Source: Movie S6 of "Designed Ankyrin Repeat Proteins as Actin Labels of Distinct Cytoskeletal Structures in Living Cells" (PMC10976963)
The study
The authors selected DARPins, small synthetic binding proteins, against actin by ribosome display, tested them on purified actin, then expressed them as fluorescent fusions in living cells to examine where each one localises.

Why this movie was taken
It tests the probes in cells with a large bleb. Live human osteosarcoma U2OS cells are confined between two non-adhesive, PLL-PEG-coated glass surfaces held apart by 4.5 µm beads; some of the cells then form one large bleb projecting from the cell body. Spinning disk confocal, 37 °C. Three rows, one cell each, with the same cell shown in both columns. Left, green: an mEGFP-tagged DARPin (top 1784_A7, middle 1784_G3.3, bottom 2356_E5). Right, magenta: mCherry-LifeAct, a widely used actin probe, coexpressed in that cell. A printed clock runs from 0.0 to 59.6 s over 150 frames, about 0.4 s apart. Scale bar 20 µm.

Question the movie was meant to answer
How is each DARPin distributed between the bleb and the cell body over time, and how does this compare with LifeAct in the same cell?

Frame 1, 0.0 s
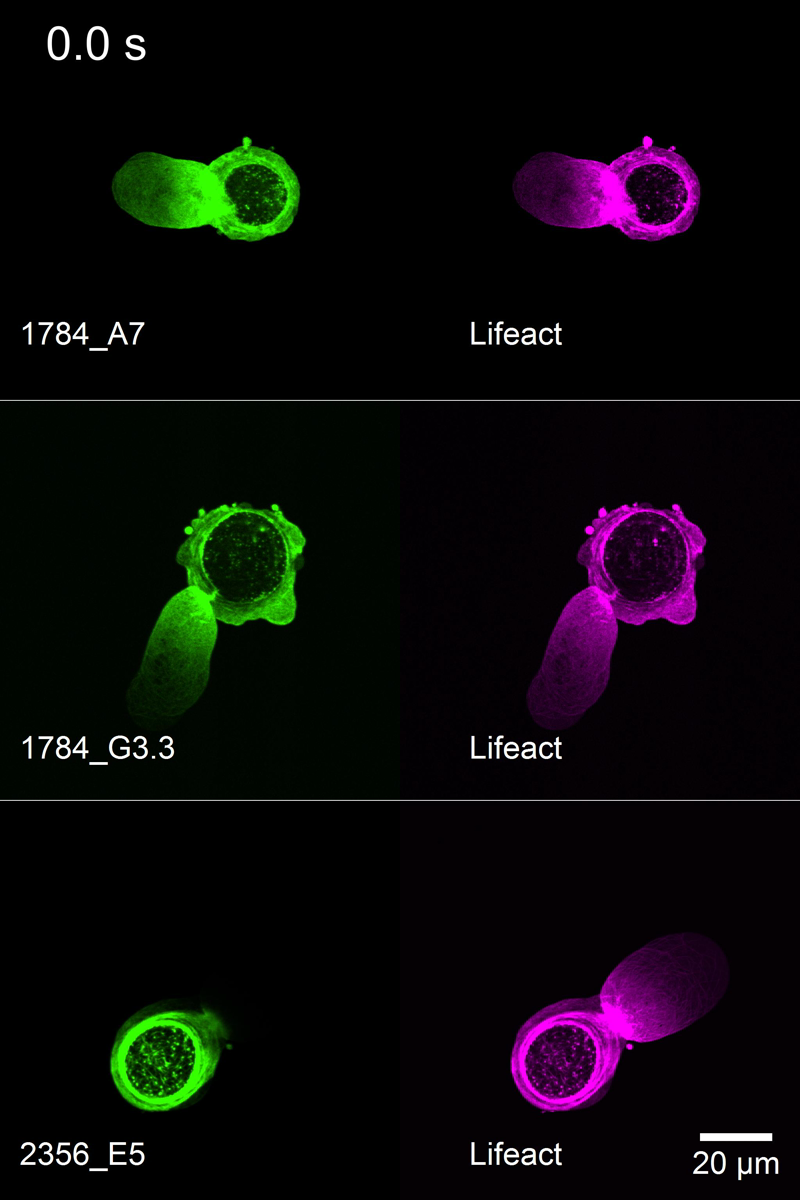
Squeezed without adhesion, each U2OS cell probably relies on its contractile actomyosin cortex to press cytoplasm into one large bleb. In confined melanoma cells, actin in such a bleb is reduced at the tip and flows from tip to neck, where myosin II is concentrated (PMC4522647). The experiment asks whether each DARPin follows all of this actin or only part of it, with LifeAct as the reference in the same cell.

All three blebs are already formed. LifeAct is strongest at the neck and weakens toward the tip, a gradient that fits rearward flow, although one frame cannot show movement. Actin bundles encircle a dark central disc, probably the nuclear region, whose puncta might lie in cortex pressed against the glass. The 1784_G3.3 cell also carries small peripheral blebs, and the 2356_E5 body has actin-poor crescents at its margin, so cortex is sparse in places on the bodies too.

1784_A7 spreads toward the tip somewhat more evenly than LifeAct, perhaps because it binds sparse actin well or has a larger unbound pool. 1784_G3.3 falls more steeply than LifeAct and nearly vanishes at the tip. 2356_E5 labels the body's bundles but is almost absent from the bleb that LifeAct reveals, and is weak even at the LifeAct-rich neck. Actin density alone therefore does not explain it: it may prefer older or differently decorated filaments, or exchange too slowly to spread into moving cortex.

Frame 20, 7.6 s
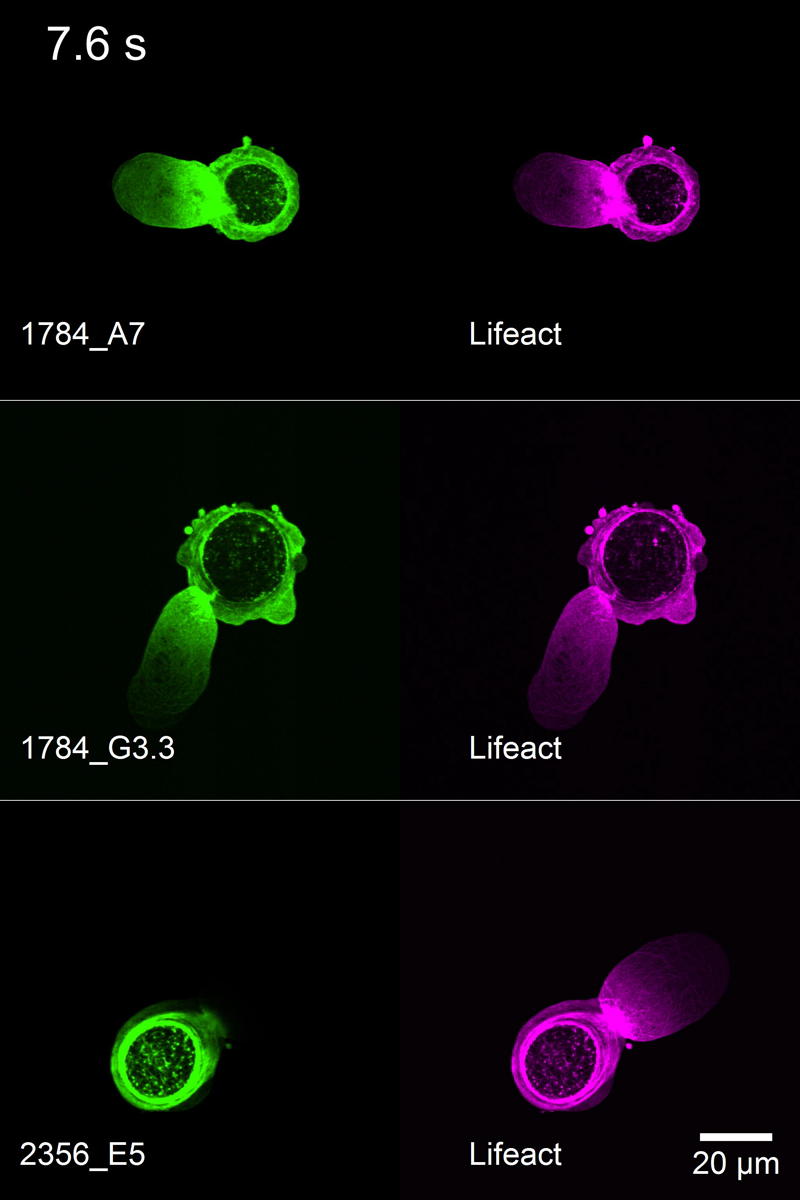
The cortex of each large bleb is flowing rearward: actin texture inside it travels from the tip toward the neck, while the puncta in the body's central disc stay put. LifeAct moves at roughly 13 µm/min in the 2356_E5 cell, about 6 µm/min in the 1784_A7 cell and 3–4 µm/min in the 1784_G3.3 cell. The blebs nevertheless hold their size and their gradients, so assembly toward the tip probably replaces what leaves and disassembly near the neck removes what arrives. 1784_A7 and 1784_G3.3 move with LifeAct, so much of each is bound to this cortex. Slight dimming of LifeAct in the 1784_A7 cell could be bleaching.

On the 1784_G3.3 body, a small, faint bleb on the side away from the large one bulges almost 1 µm further. Both probes label it weakly, as expected if membrane has lifted off before a dense cortex reassembles. On the 2356_E5 body an actin-poor crescent also swells slightly.

2356_E5 still barely enters its bleb. Its free pool is probably small, and molecules that bind there slowly enough would be carried back by the flow, though the display range may hide a faint pool.

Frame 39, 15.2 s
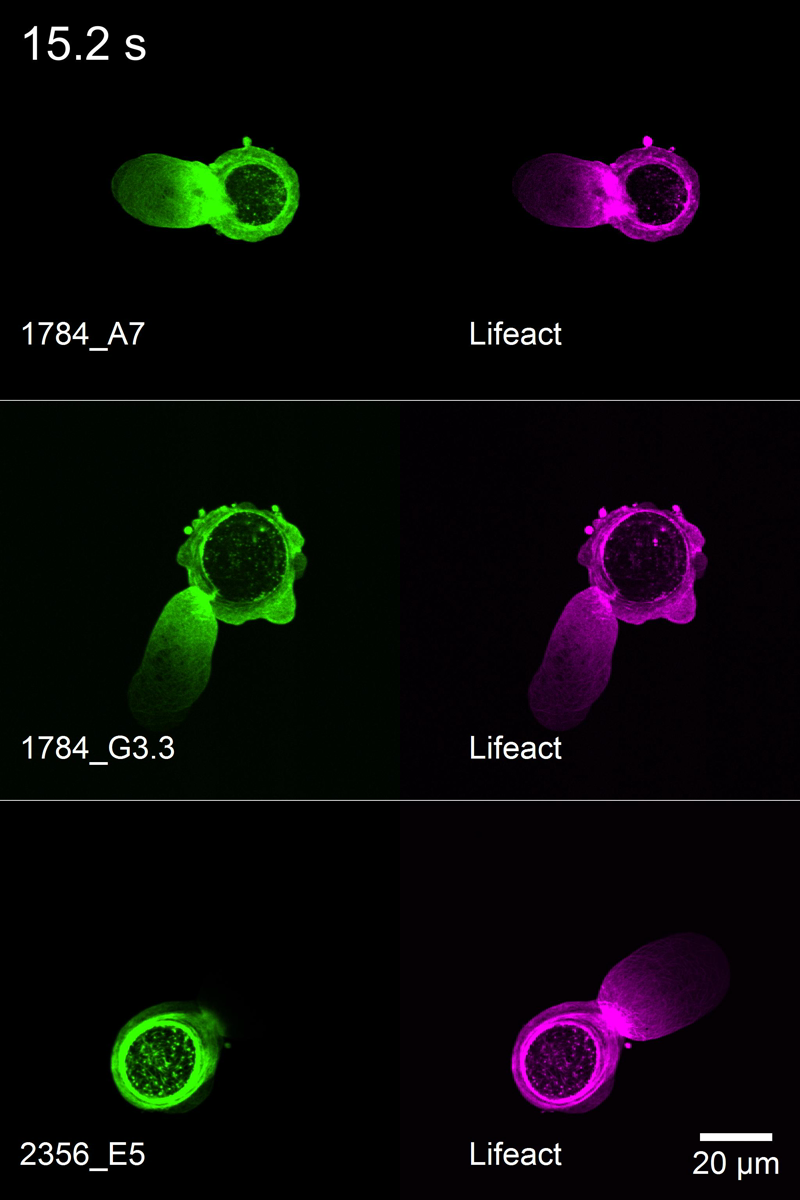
The cells keep renewing membrane-cortex contact locally while the large blebs hold their overall size and their rearward flow continues. On the 1784_G3.3 body, the side bleb does not simply stop: from about 11 s a second faint lobe lifts off next to it along the margin, while the first lobe gains both probes. Membrane is thus detaching at the advancing end while cortex rebuilds behind it. A second low bulge begins to rise between the bright round protrusions.

The 2356_E5 body does something similar. An actin-poor crescent spreads along the margin, away from the large bleb, and the detached part is weak in both probes. At the tip of the 1784_A7 bleb the membrane lifts off a small cap, leaving a thin actin arc behind that moves rearward, so the tip probably advances by small blebs of its own.

LifeAct fades further throughout the 1784_A7 cell while 1784_A7 stays bright. Loss of cortex should lower both signals, so mCherry bleaching is more likely.

2356_E5 shows no progressive filling of its large bleb, so its exclusion there looks like a steady state and not slow entry.

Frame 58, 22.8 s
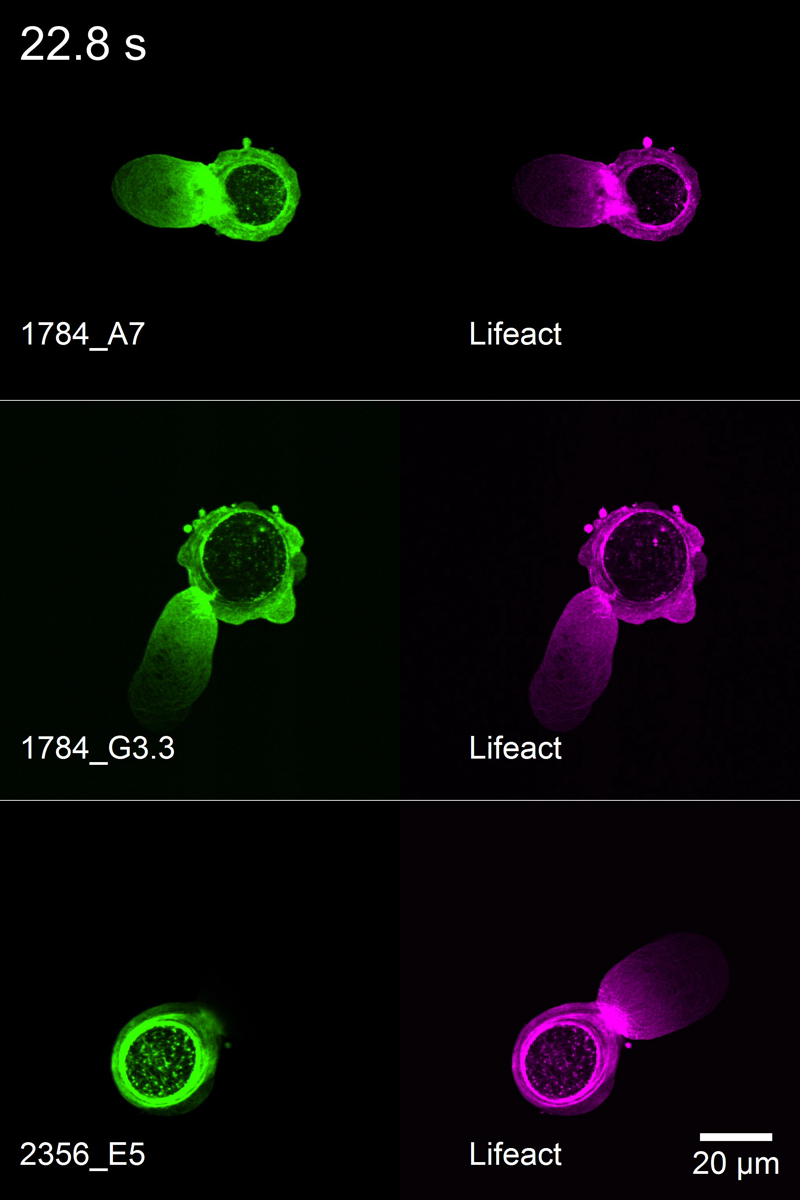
The confined cells run continuous cortical flow under near-constant large blebs: texture keeps moving from tip to neck while LifeAct still rises toward each neck. A gradient that survives such transport must be fed by assembly and drained by disassembly, and is not a static relic.

On the 1784_G3.3 body, the second lobe of the side bleb fills out to its full bulge, and the first lobe keeps gaining 1784_G3.3 and LifeAct, with no clear retraction. This order, bare membrane first and cortex later, fits published accounts in which a bleb expands for 10–30 s before a cortex reforms inside it (PMC4632591). The bulge between the round protrusions also grows.

On the 2356_E5 body the actin-poor crescent advances further from the large bleb, and its older part starts to recover both probes. 2356_E5 can therefore load onto rebuilding cortex in the body, while it still fails to enter the large bleb.

LifeAct dims again across the 1784_A7 cell while bleb size and DARPin signal largely hold, which still favours mCherry bleaching. Just before 22.8 s another small cap begins to lift at this bleb's tip.

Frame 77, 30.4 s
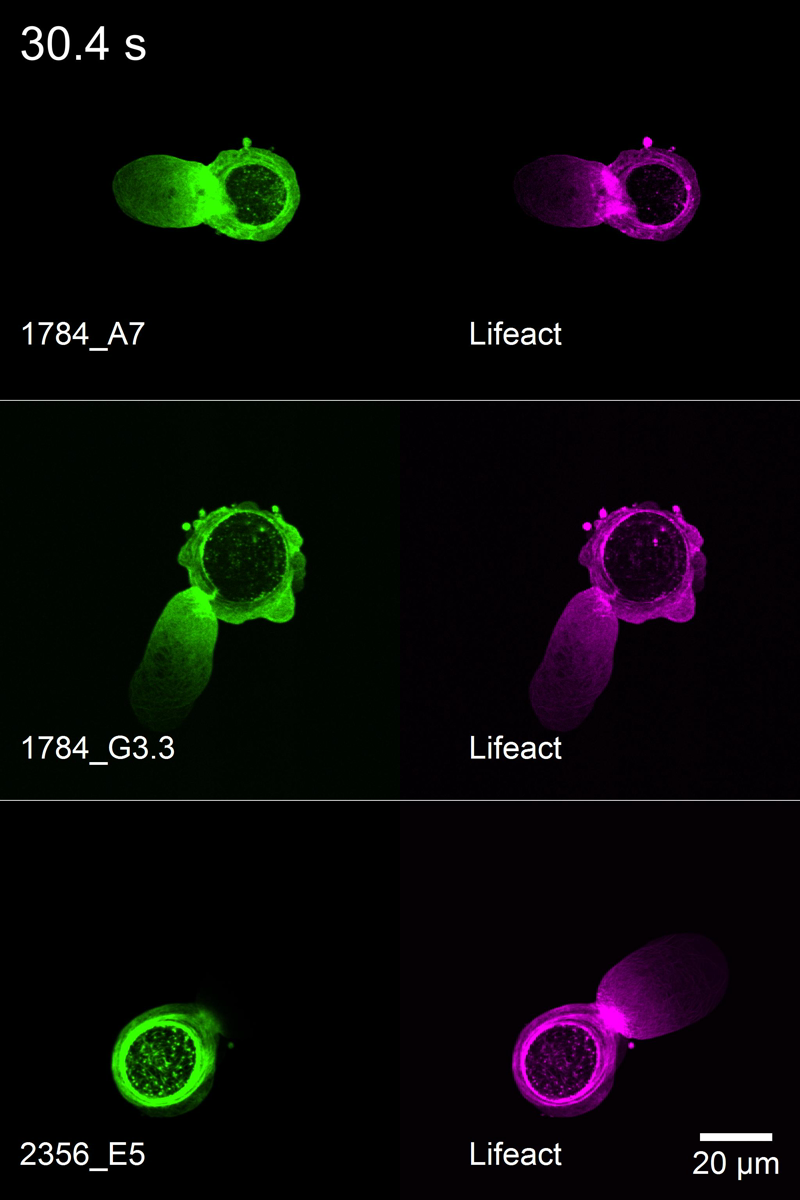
Two of the bodies now shed new patches of membrane from their cortex. On the 1784_G3.3 cell a third lobe bulges out at the advancing end of the side bleb from about 23 s, and a new faint bleb emerges beside the most isolated round protrusion. The older lobes keep gaining both probes, so cortex is recovering behind the detachment front.

On the 2356_E5 cell a fresh bleb opens on the body right beside the neck at about 29 s. There 2356_E5 drops more than tenfold and LifeAct about fourfold. Both probes lose signal because cortex is locally lost, and LifeAct's smaller drop could be partly soluble probe, since in other work it also binds actin monomers.

The large blebs keep their size and their tip-to-neck flow. 1784_A7 still extends to its bleb's tip, where a small cap has again lifted ahead of a thin actin arc. 1784_G3.3 still falls steeply toward the tip. 2356_E5 remains absent from the large bleb, and the strongest comparison is at the neck, where LifeAct is concentrated but the DARPin is weak.

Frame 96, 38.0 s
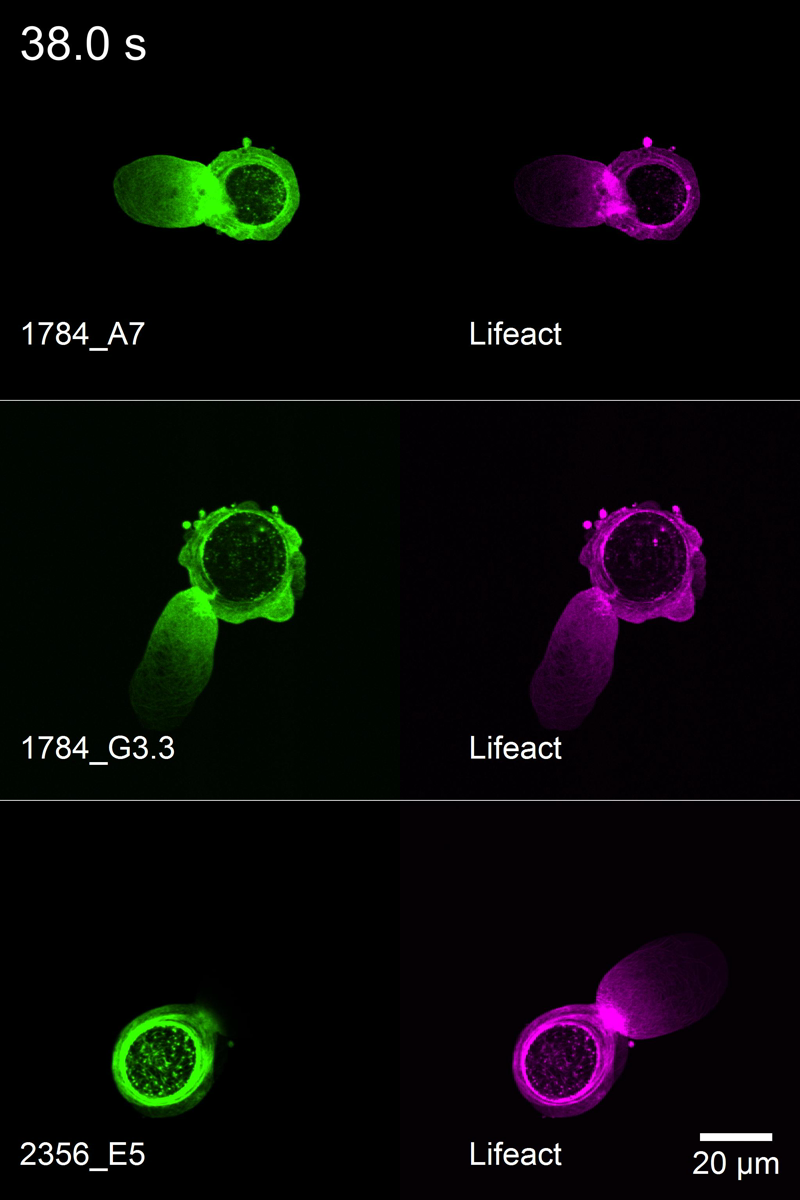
On the 2356_E5 body, the bleb beside the neck swells and widens along the margin, reaching a bulge of about 2 µm. Its LifeAct signal starts to climb while 2356_E5 stays near zero, so actin returns to the membrane before this DARPin does. The older crescent further round continues to lose cortex at its leading end and recover it at its trailing end.

On the 1784_G3.3 body the first lobes of the side bleb keep gaining both probes, and a fourth patch begins to lift near 38 s. The blebs between and beside the bright round protrusions persist. The brightest puncta inside the ring of bundles keep their positions, so they are probably anchored assemblies, in contrast to the large bleb's flowing cortex.

The large-bleb patterns are unchanged despite continued rearward flow: 1784_A7 extends to the tip, 1784_G3.3 falls off more steeply than LifeAct, and 2356_E5 stays on the body. After 38 s, simple slow filling is an increasingly unlikely explanation for the exclusion of 2356_E5. Flow that keeps removing a slowly exchanging probe could maintain it.

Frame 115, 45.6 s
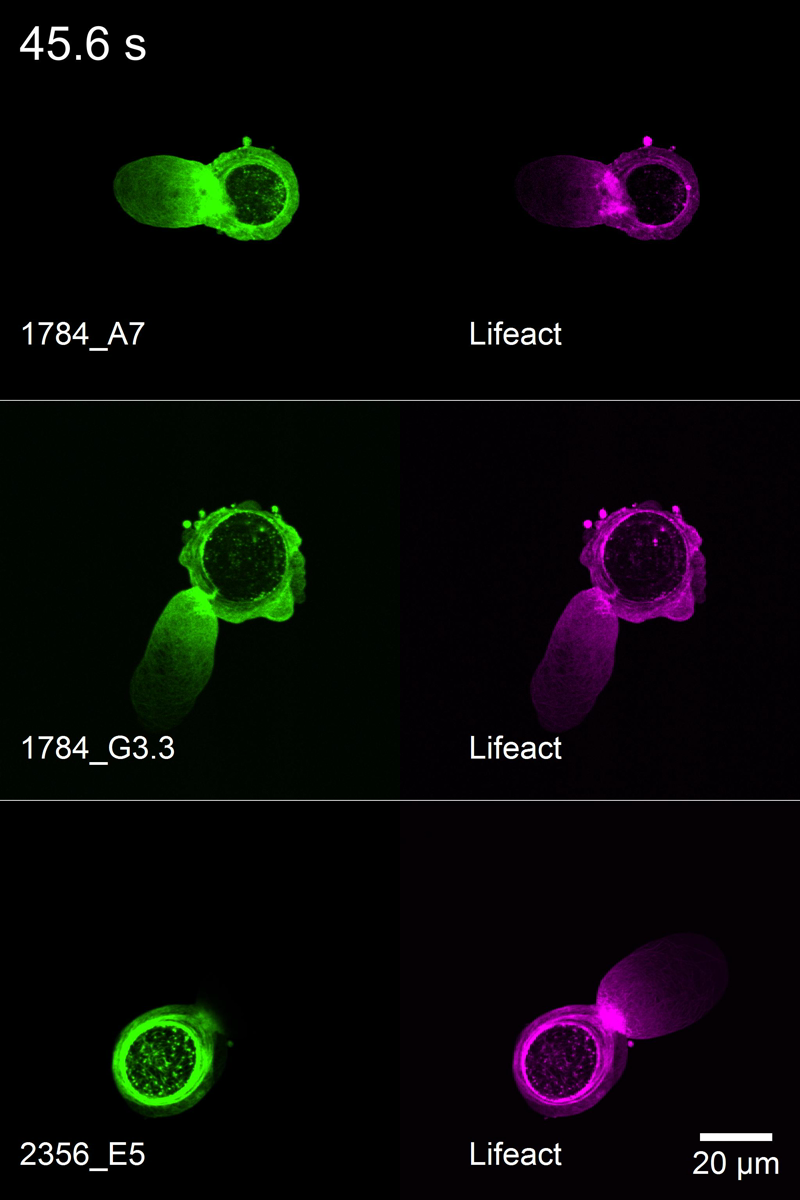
The 1784_G3.3 cell extends its chain of side blebs again: the fourth lobe reaches its bulge while the three behind it gain 1784_G3.3 and LifeAct. The patchier labelling is thus real cortical recovery, oldest lobe first. In its large bleb, 1784_G3.3 outlines a fine meshwork that drifts toward the neck at about 3 µm/min together with LifeAct, so the probe sits on a moving cortex; a purely soluble pool would look smooth.

On the 2356_E5 body, the bleb beside the neck has stopped expanding and its LifeAct has risen to nearly twice the freshly detached level, whereas 2356_E5 has only begun to return. In the older crescent, by contrast, 2356_E5 has largely recovered at the trailing end. Loading of this DARPin onto new cortex in the body therefore takes tens of seconds and lags LifeAct.

LifeAct continues to fade in the 1784_A7 cell without a matching DARPin loss, so bleaching remains the likelier cause. 2356_E5 reaches the neck only weakly and is still missing from the large bleb.

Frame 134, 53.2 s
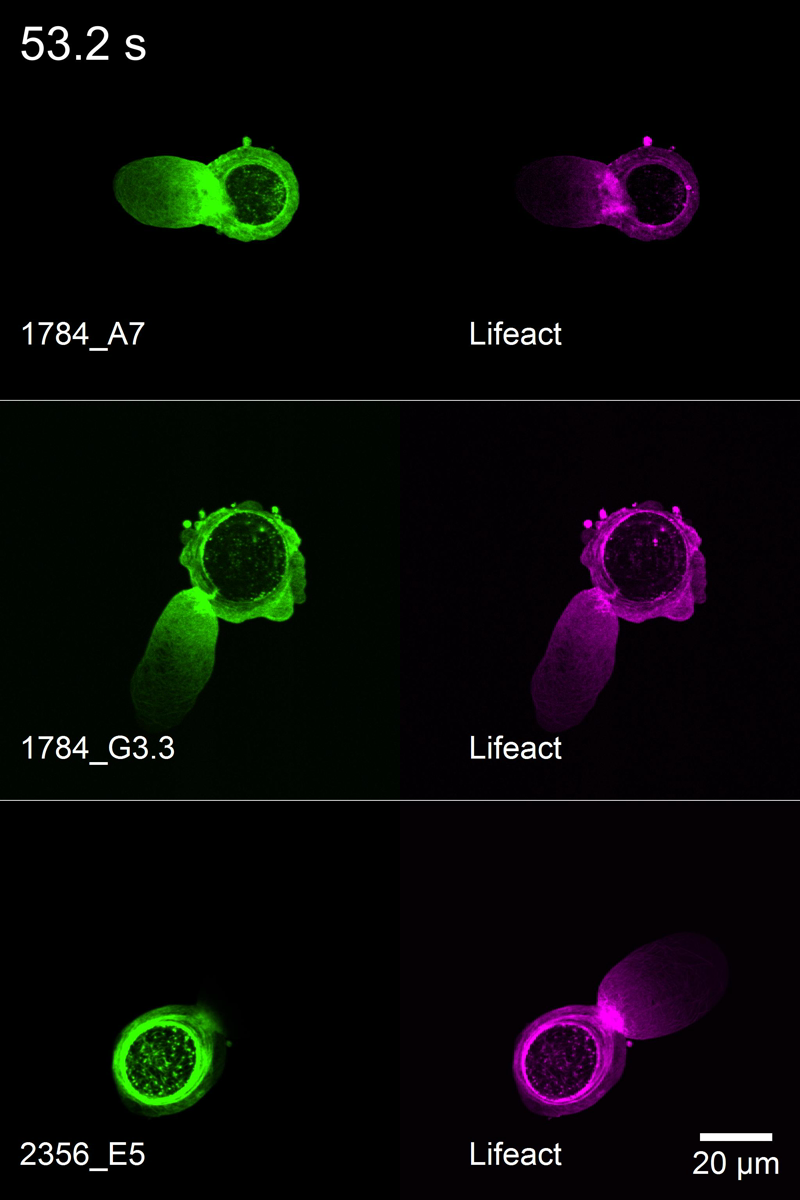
Cortical detachment and repair continue around the bodies. On the 1784_G3.3 cell a new, very faint bleb lifts from the body's far side from the large bleb at about 50 s, both probes falling sharply there as the membrane moves outward. In the older chain of side blebs all lobes hold while their cortex thickens. The bulge among the bright round protrusions, which has been rising since about 11 s, stays out as another weakly labelled bleb.

On the 2356_E5 body the detachment front keeps moving away from the neck, and the part first detached is now drawn in and well labelled by both probes, so cortex recovery is accompanied by partial retraction.

LifeAct remains dim in the 1784_A7 bleb while the DARPin still reaches the tip. Because LifeAct binds and releases actin rapidly in other work, bleached molecules should mix through the cell and dim every structure, with sparse bleb actin nearing the display floor first.

Rearward flow persists in the large blebs, and 2356_E5 is still excluded from its own.

